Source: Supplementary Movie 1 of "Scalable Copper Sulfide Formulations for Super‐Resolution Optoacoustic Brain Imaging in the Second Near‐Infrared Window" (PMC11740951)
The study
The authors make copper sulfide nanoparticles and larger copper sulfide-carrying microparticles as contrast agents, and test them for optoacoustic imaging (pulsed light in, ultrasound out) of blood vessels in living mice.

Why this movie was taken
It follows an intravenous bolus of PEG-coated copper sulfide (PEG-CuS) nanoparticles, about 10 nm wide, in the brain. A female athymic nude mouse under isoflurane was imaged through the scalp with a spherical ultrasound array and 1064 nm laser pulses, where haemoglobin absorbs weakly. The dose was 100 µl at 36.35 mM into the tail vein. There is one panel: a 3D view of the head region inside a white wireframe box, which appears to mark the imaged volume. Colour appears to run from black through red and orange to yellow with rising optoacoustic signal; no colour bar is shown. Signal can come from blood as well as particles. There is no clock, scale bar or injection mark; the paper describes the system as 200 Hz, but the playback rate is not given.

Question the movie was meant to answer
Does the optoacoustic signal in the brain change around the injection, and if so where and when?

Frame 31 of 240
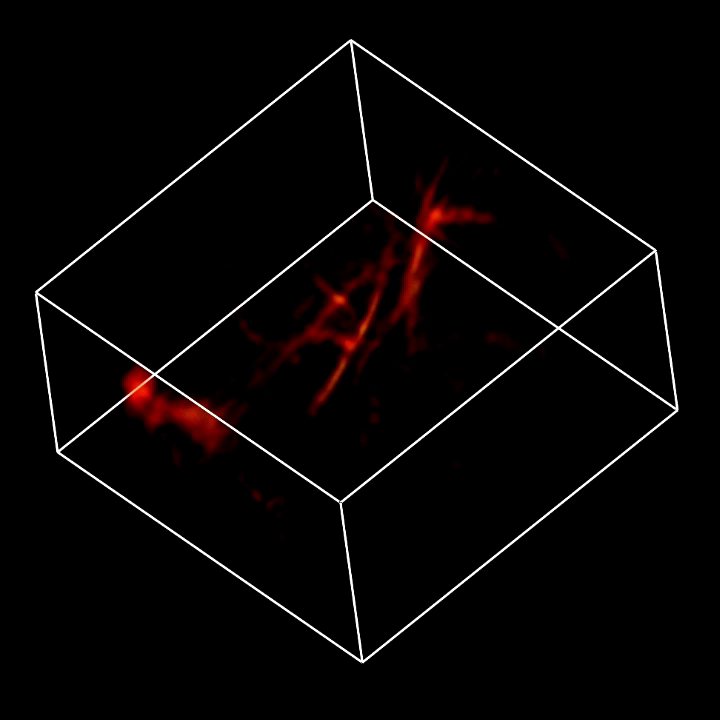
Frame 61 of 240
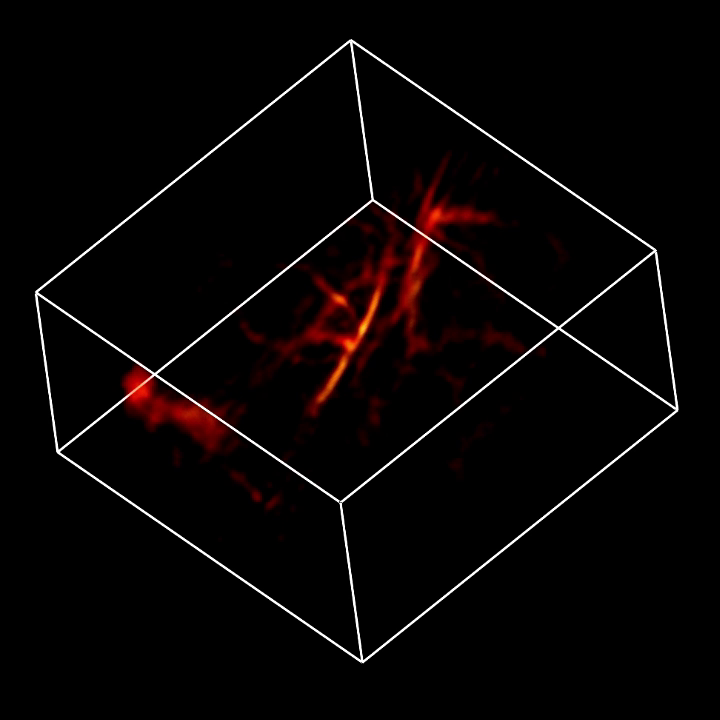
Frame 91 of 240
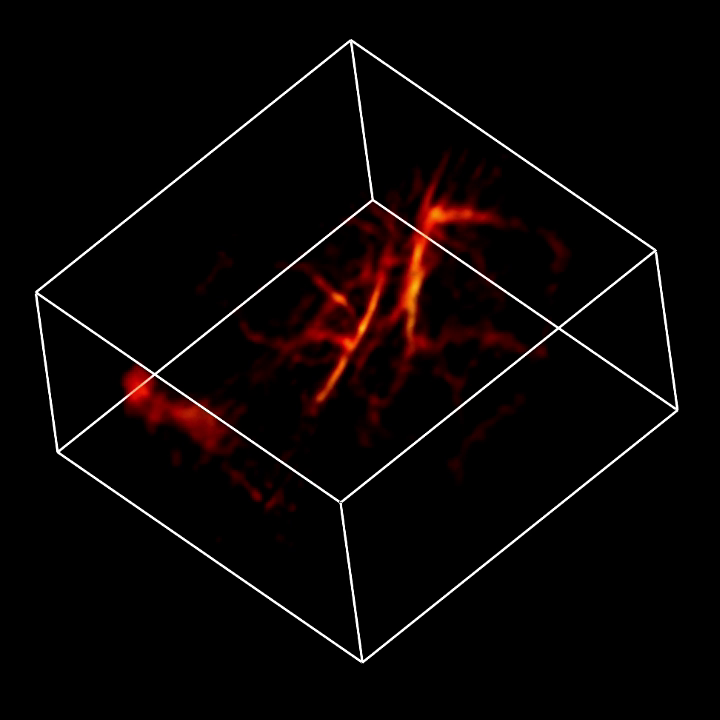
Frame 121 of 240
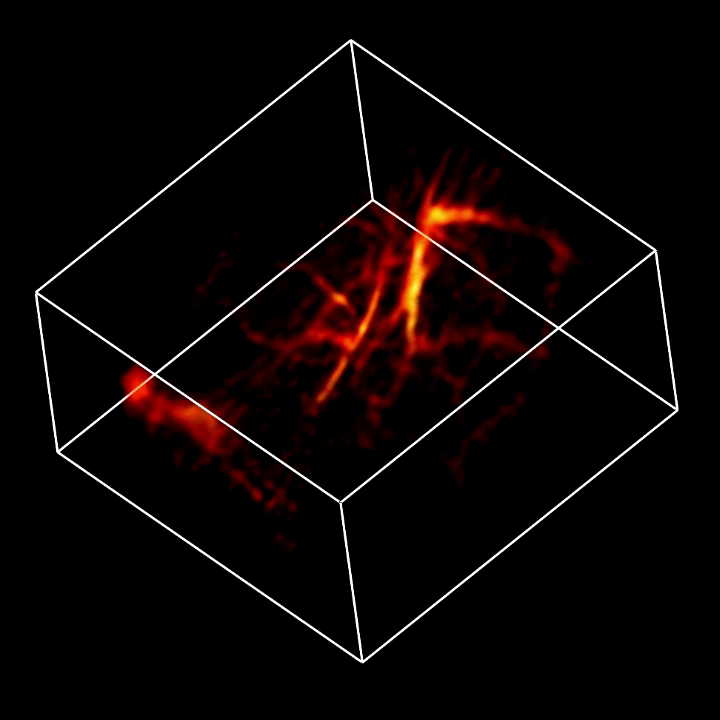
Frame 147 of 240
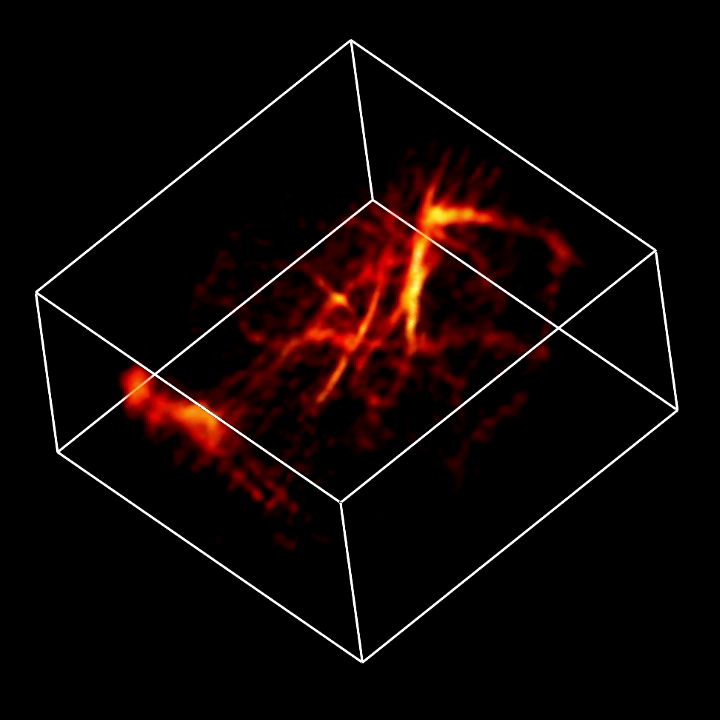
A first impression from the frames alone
The bright junction changes its long axis, suggesting an early and a late vessel crossing. Seen: between about frames 28 and 121 the junction lies on an oblique line that has one arm pointing away from the network and the other running toward the slender vessel. From about frame 158 its strongest extensions lie on the other diagonal, one toward the crossing branch and one toward the trunk's upper end. The spot stays in place while its connected limbs switch. Inference: two vessels with different filling times, perhaps an artery and a vein, probably overlap in this projection. The junction would then not be a true branch point, and its steady rise would be the sum of two phases. If so, bolus timing separates vessel classes that shape alone merges.

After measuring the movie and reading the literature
Brain vessel cross fills along two lines successively
In one recording of one mouse brain, a bright X-shaped spot brightens first along one line and later along the other, which most simply means that an early-filling and a late-filling vessel meet or pass close together there.

Two things could not be tested: vessel class, because there is no oxygenation or flow direction, and depth at voxel level, because only rendered images are supplied. What follows is one spot in one movie of one mouse.

The bright spot in the fine network is an X, and its four arms fill in two pairs. Before the bolus the spot already lies on the upper-right to lower-left line. From frames 21-28 the other two arms brighten, nearly together with the slender vessel beside them; they lead from frame 43 to 153. The first pair stays flat until about frame 120, then rises and dominates to the end. The first reader saw the later swap, but missed that the late line is also the baseline line and that the early upper-left arm never fades.

The swap survives subtraction of each arm's flanks: the difference between lines goes from -47 to +36 to -82, with scatter of 3 to 7. A per-pixel fit with curves taken elsewhere draws two lines that cross at the spot. The spot's own curve needs both phases. One blemish is that the lower-right arm also carries some of the trunk's middle-phase signal.

The arms therefore do not share one arrival. An early artery and a late vein is the likeliest naming, but it is inference. The late line registers to the chain the paper labels superior sagittal sinus. Against it, the paper labels the early arm 'Vein', and the purple region that registers onto that arm has a mainly late trace.

The reader also proposed overlap in projection. Figure 2D gives a second angle of what is very probably the same recording; six of seven landmarks register within a figure pixel. There, too, the spot stays in place while its limbs change, and best depths are similar. But the late line's depth is loose, the early and late peaks sit 10 pixels apart in the movie, and limbs in the figure were read by eye. Meeting or close passage is favoured; wide separation is not excluded.

The paper reports arrival delays and prints these images without describing the swap. Its blue region, drawn on the spot, has a one-step trace that does not match. Separating vessels by bolus timing is established; the nearest technique opened is optoacoustic timing in the heart. This is a local example of a known kind.

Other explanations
1. One true branch point with one shared arrival: against, two onset groups about 100 frames apart in 4 of 4 arms. 3%.
2. Vessels far apart in depth, overlapping only in projection (the reader's reading). For: early and late peaks lie 10 px apart in the movie, at (343,301) and (333,299), and the late line's depth is loose. Against: the spot is shared in a second view and best depths are similar; a pure maximum projection fits poorly (RMSE 21 against 4.5), though the rendering rule is unknown. About 25%, within the 85% for two phases.
3. Two veins with different filling times. For: the 'Vein' label and the purple trace. Against: the early arms start with the earliest vessel measured. About 20%, also within the 85%.
4. Display artefact (frame scaling, saturation, drift): against, one pair of arms rises while the other stays flat. The colour scale is nonlinear, so amplitudes are approximate. 3%.
5. Rising haze: gaps between arms rise from 6 to 110, which inflates late signal; after flank subtraction the swap remains. 4%.

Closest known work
Nearest opened: PMC11740951 (source): same experiment and arrival delays per vessel. Left as new: only that one spot holds two filling phases, one along each line.
PMC4486932 (opened, passages): optoacoustic ICG bolus, difference in time to peak between heart chambers. Same principle and technique; different organ, no crossing.
PMC12021043 (opened, passages): NIR-II fluorescence time courses in middle cerebral artery and sagittal sinus territories; no junction decomposition in the passages read.
PMC7303218 (opened, passages): dynamic NIR-II vessel imaging including brain; no crossing analysis in the passages read.
PMC2859413 (abstract opening only): factor analysis splits MR brain perfusion into artery, vein and sinus. Same idea by timing; another method.
PMC3485229 and PMC4218721 (abstract openings only): bolus arrival maps in mouse brain; per-pixel temporal PCA in rat retina.

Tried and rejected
Repeated frames and drift: no support. Arm brightness without flank subtraction: swap visible but mixed with haze, so redone with flanks. Maximum-projection model: poorer fit, not decisive. Opposite depth assignment for the registration: rejected, most landmarks missing by 40-80 units. Movies 2 and 3 as controls: wrong kind of data. Matching the paper's traces to the spot and its early arm: blue and purple both inconsistent. Unrun: per-voxel arrival in the raw volume, not supplied.

